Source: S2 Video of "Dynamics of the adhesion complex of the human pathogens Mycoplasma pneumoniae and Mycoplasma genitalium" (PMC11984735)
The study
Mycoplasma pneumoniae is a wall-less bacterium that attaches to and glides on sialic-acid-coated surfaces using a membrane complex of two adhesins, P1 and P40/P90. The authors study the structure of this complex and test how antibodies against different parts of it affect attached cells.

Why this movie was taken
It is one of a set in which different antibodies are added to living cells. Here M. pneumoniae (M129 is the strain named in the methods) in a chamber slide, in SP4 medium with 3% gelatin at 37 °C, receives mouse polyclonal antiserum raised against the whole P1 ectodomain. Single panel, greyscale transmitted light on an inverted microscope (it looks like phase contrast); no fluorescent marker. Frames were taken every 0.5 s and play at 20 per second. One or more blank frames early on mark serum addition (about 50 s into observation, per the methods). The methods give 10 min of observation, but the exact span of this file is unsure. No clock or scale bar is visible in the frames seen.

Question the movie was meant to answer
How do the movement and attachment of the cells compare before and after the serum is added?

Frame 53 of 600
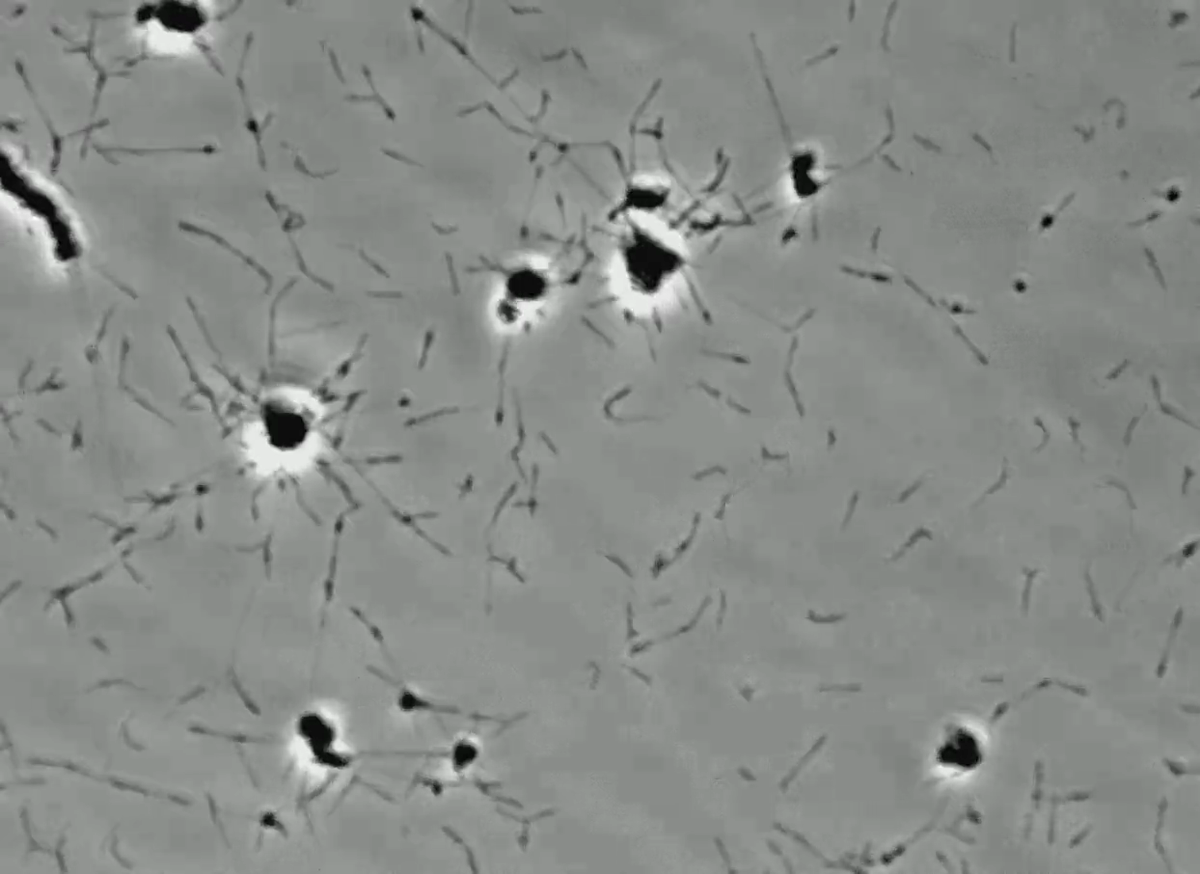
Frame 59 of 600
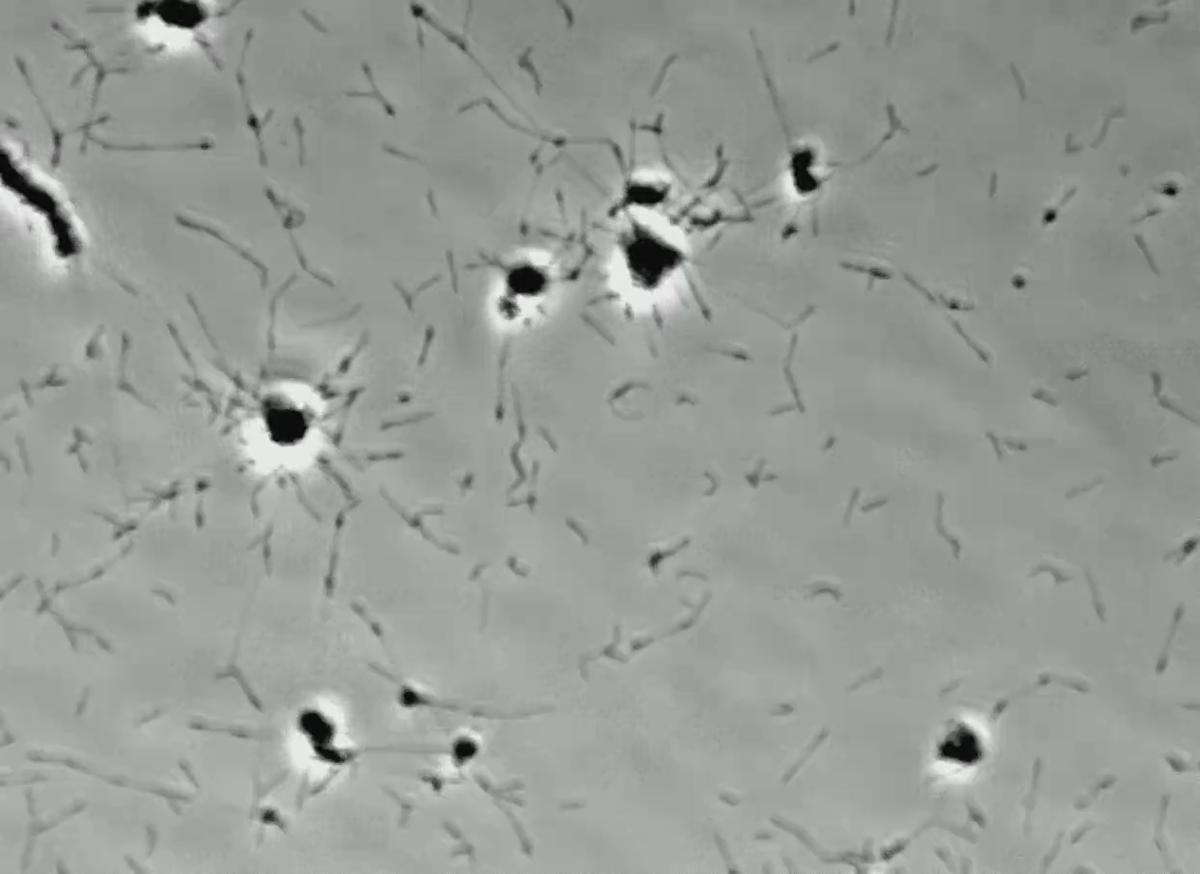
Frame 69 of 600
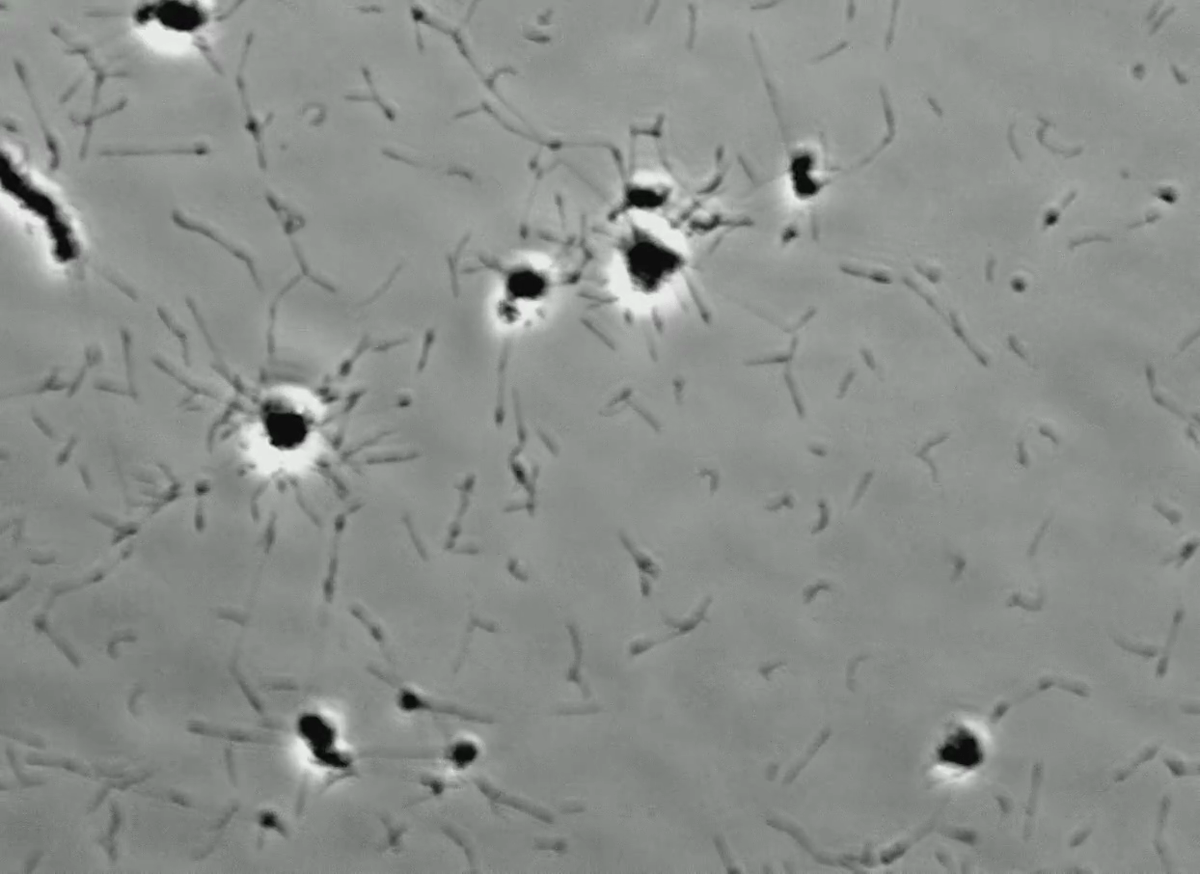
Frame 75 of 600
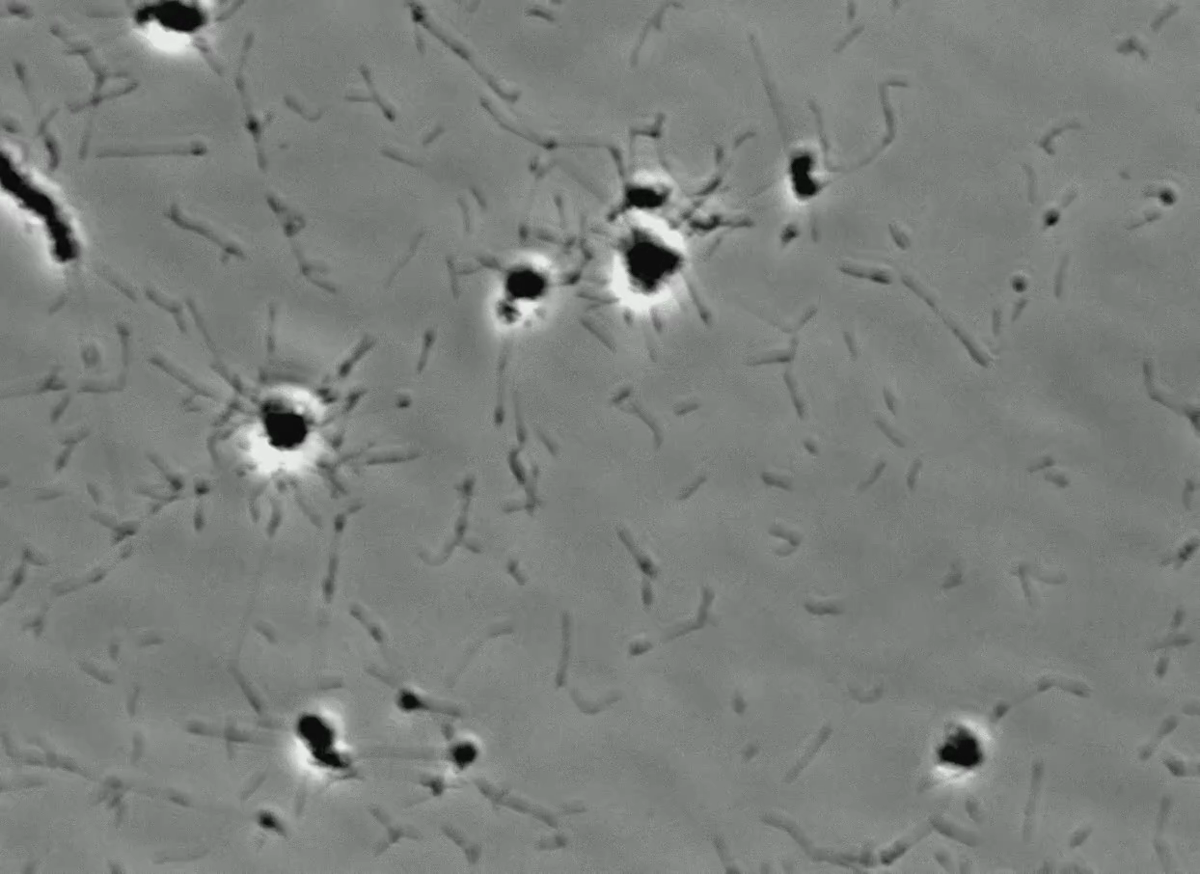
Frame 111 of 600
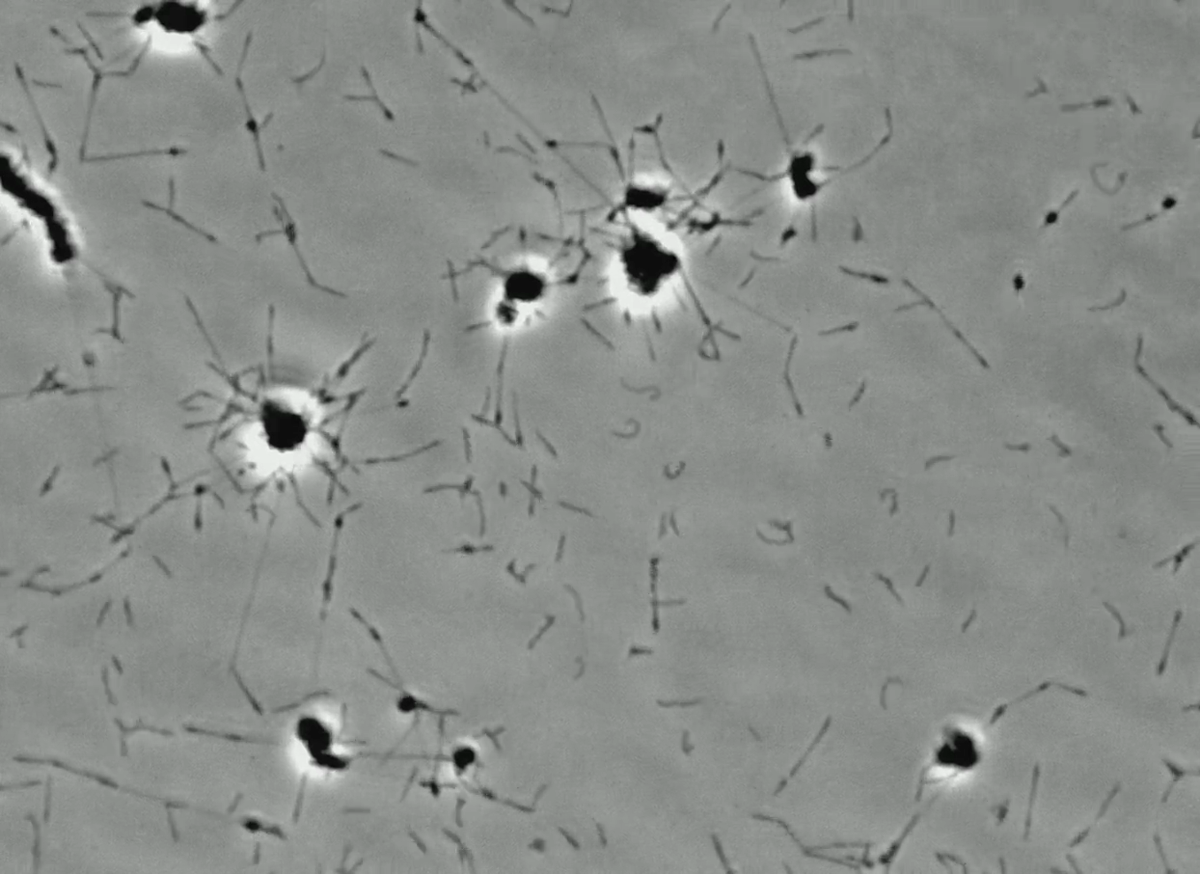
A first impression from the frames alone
The stall has two phases: fewer cells move first, and stride shortens later. My tracked measures from the notes show the share of advancing loose cells falling from 41% before serum to 32% (frames 111-159) and 24% (161-237), while the movers keep almost their earlier stride. Stride shortens only later, by about a fifth by 289-365 and about half by 431-479. Attachment is kept throughout. A simple graded loss of traction should shorten stride in all cells from the start. Inference: a cell may stall once a threshold number of its P1 complexes is locked, and the late survivors may be partly blocked cells. Varying antibody exposure or varying P1 number per cell could give the same order, and soft focus in 365-471 adds error.

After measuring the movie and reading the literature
Fewer bacteria move first; movers slow later
In one movie, after serum against their main adhesin is added, gliding bacteria are first less often on the move while movers keep nearly full speed, and only later do the remaining movers drop to about half speed.

What could not be tested comes first. There is one movie with this serum, no dose series, no pre-immune or PBS movie, and no view of bound antibody. The cause is therefore open, and one test I hoped would support a mechanism did not separate from controls.

Mycoplasma pneumoniae glides in runs broken by pauses. The first reader proposed that serum against the P1 ectodomain first reduces the number of moving cells and only later shortens stride. As a population order, this is seen. Tracks that ever moved were 300 of 417 early, 437 of 667 in the middle and 224 of 489 late. Within the post-serum field the mobile share fell to 0.75 of its early value by frames 160-280 [0.65-0.86], while mover speed stayed at 0.97 [0.91-1.04]. By frames 470-600 the ratios were 0.32 and 0.51. Two movies with sera called inactive kept mover speed flat (late/early 1.01 and 1.13) and lost 10-15% of mobility. Synthetic blur did not change speed, and speed stayed low after a sharp refocus.

Limits matter. The pre-serum field is another place, and both mobility and speed drop across that change, so the first step of the original claim is unsafe. Only one of three subregions shows the order significantly by itself. After about frame 280 both measures fall together.

The reader's mechanism is partly supported at most. Early stopping was not generally permanent: 100 of 164 stops in frames 54-280 were seen to restart, 64 were lost or ended parked, and restart was low at 110-160 (17 of 37). The share of time moving fell through more stops and fewer starts overall, but the stop-rate rise also occurs in S4, and restart after observed stops has no steady trend. Early movers kept constant speed within cells. Later movers slowed slightly within cells, -0.121% per frame, but only 113 of 212 had a negative slope and the difference from both control movies includes zero. Whether each late survivor slows, or fast cells drop out, is unsettled. Whether single stops are abrupt is also unsettled.

My inference is a growing partial block with many redundant legs, so that running is interrupted before it is slowed; uneven exposure or P1 number per cell remains possible. The paper tabulates motile fractions and time to half stopped and describes slowing then halting for a monoclonal. Loss of movers and speed under sialyllactose is published. Seto 2005 could not be opened. Only the order for this serum is left as new.

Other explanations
1. Threshold lock: a cell stalls for good once enough P1 is locked (the reader's idea), about 15%. FOR: early movers keep speed; 64 of 164 early stops had no restart seen, and restart was low at 110-160 (17 of 37). AGAINST: 100 of 164 early stops restarted. Abruptness of single stops cannot discriminate: last-4/base speed 0.65 (n=31) against 0.45 in S4 (n=38), overlapping.

2. Uneven serum arrival in gelatin, or different P1 number per cell, about 20%. FOR: predicts some cells stop while others are untouched; not excluded. AGAINST: three subregions have the same direction with no visible front. P1 number is untested.

3. Late fall from selective loss of fast cells rather than slowing of each cell, about 12%. FOR: within-cell slowing is not separable from controls; in 320-500 its slope (-0.114) is half the population's (-0.243). AGAINST: the within-cell slope is negative and excludes zero in 280-600.

4. Ageing, light, joining clumps, focus or tracking bias, about 8%. FOR: stationary creep and raised stop rate in S4; track breaks and identity swaps add false stops and starts. AGAINST: flat speed in S3 and S4; blur test.

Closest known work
Nearest opened: PMC8498583. Free sialyllactose slows and then stops or releases gliding cells; gliding cells 55% to 26% and speed 0.33 to 0.19 µm/s over 0.1-0.5 mM. Same: movers and speed both fall. Differs: receptor competitor, dose series; slowing is described before stopping.

PMC11984735 (source; opened): same movie, fraction stopped and RT50 only.

PMC4923136 (opened, review) and the source both report Seto et al. 2005, PMC1064011 (tried, not in the open collection): a P1 monoclonal lowers gliding speed over time and removes gliding cells. Whether it gives the order of fraction and speed could not be checked.

PMC7560827 (opened at passages): C-domain polyclonals inhibit adhesion; no speed course seen.

Left as new: only the order, mobile share falling before mover speed, for a polyclonal P1 serum without detachment as the main outcome.

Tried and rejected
- 13 px link limit: lost fast cells (about 10 px or more per frame); replaced by 28 px with prediction.
- Mover speed from single steps above 3 px: truncates the fall.
- Defocus as cause of late slowing: not supported.
- Before/after comparison across the blank frames: set aside, different field.
- Abrupt or gradual single stops: few, noisy, selection-dependent; undecided.
- My earlier statement that late cells individually slow while controls do not: withdrawn, the direct difference includes zero.
- 'Fewer restarts' as the specific early mechanism: weakened, restart after observed stops shows no steady trend.
- Clock: 0.5 s per frame (caption) and serum at 50 s (Methods) disagree with serum near frame 48-51, so results are in frames.
- S3 before frame 200: near-duplicates and compression damage.

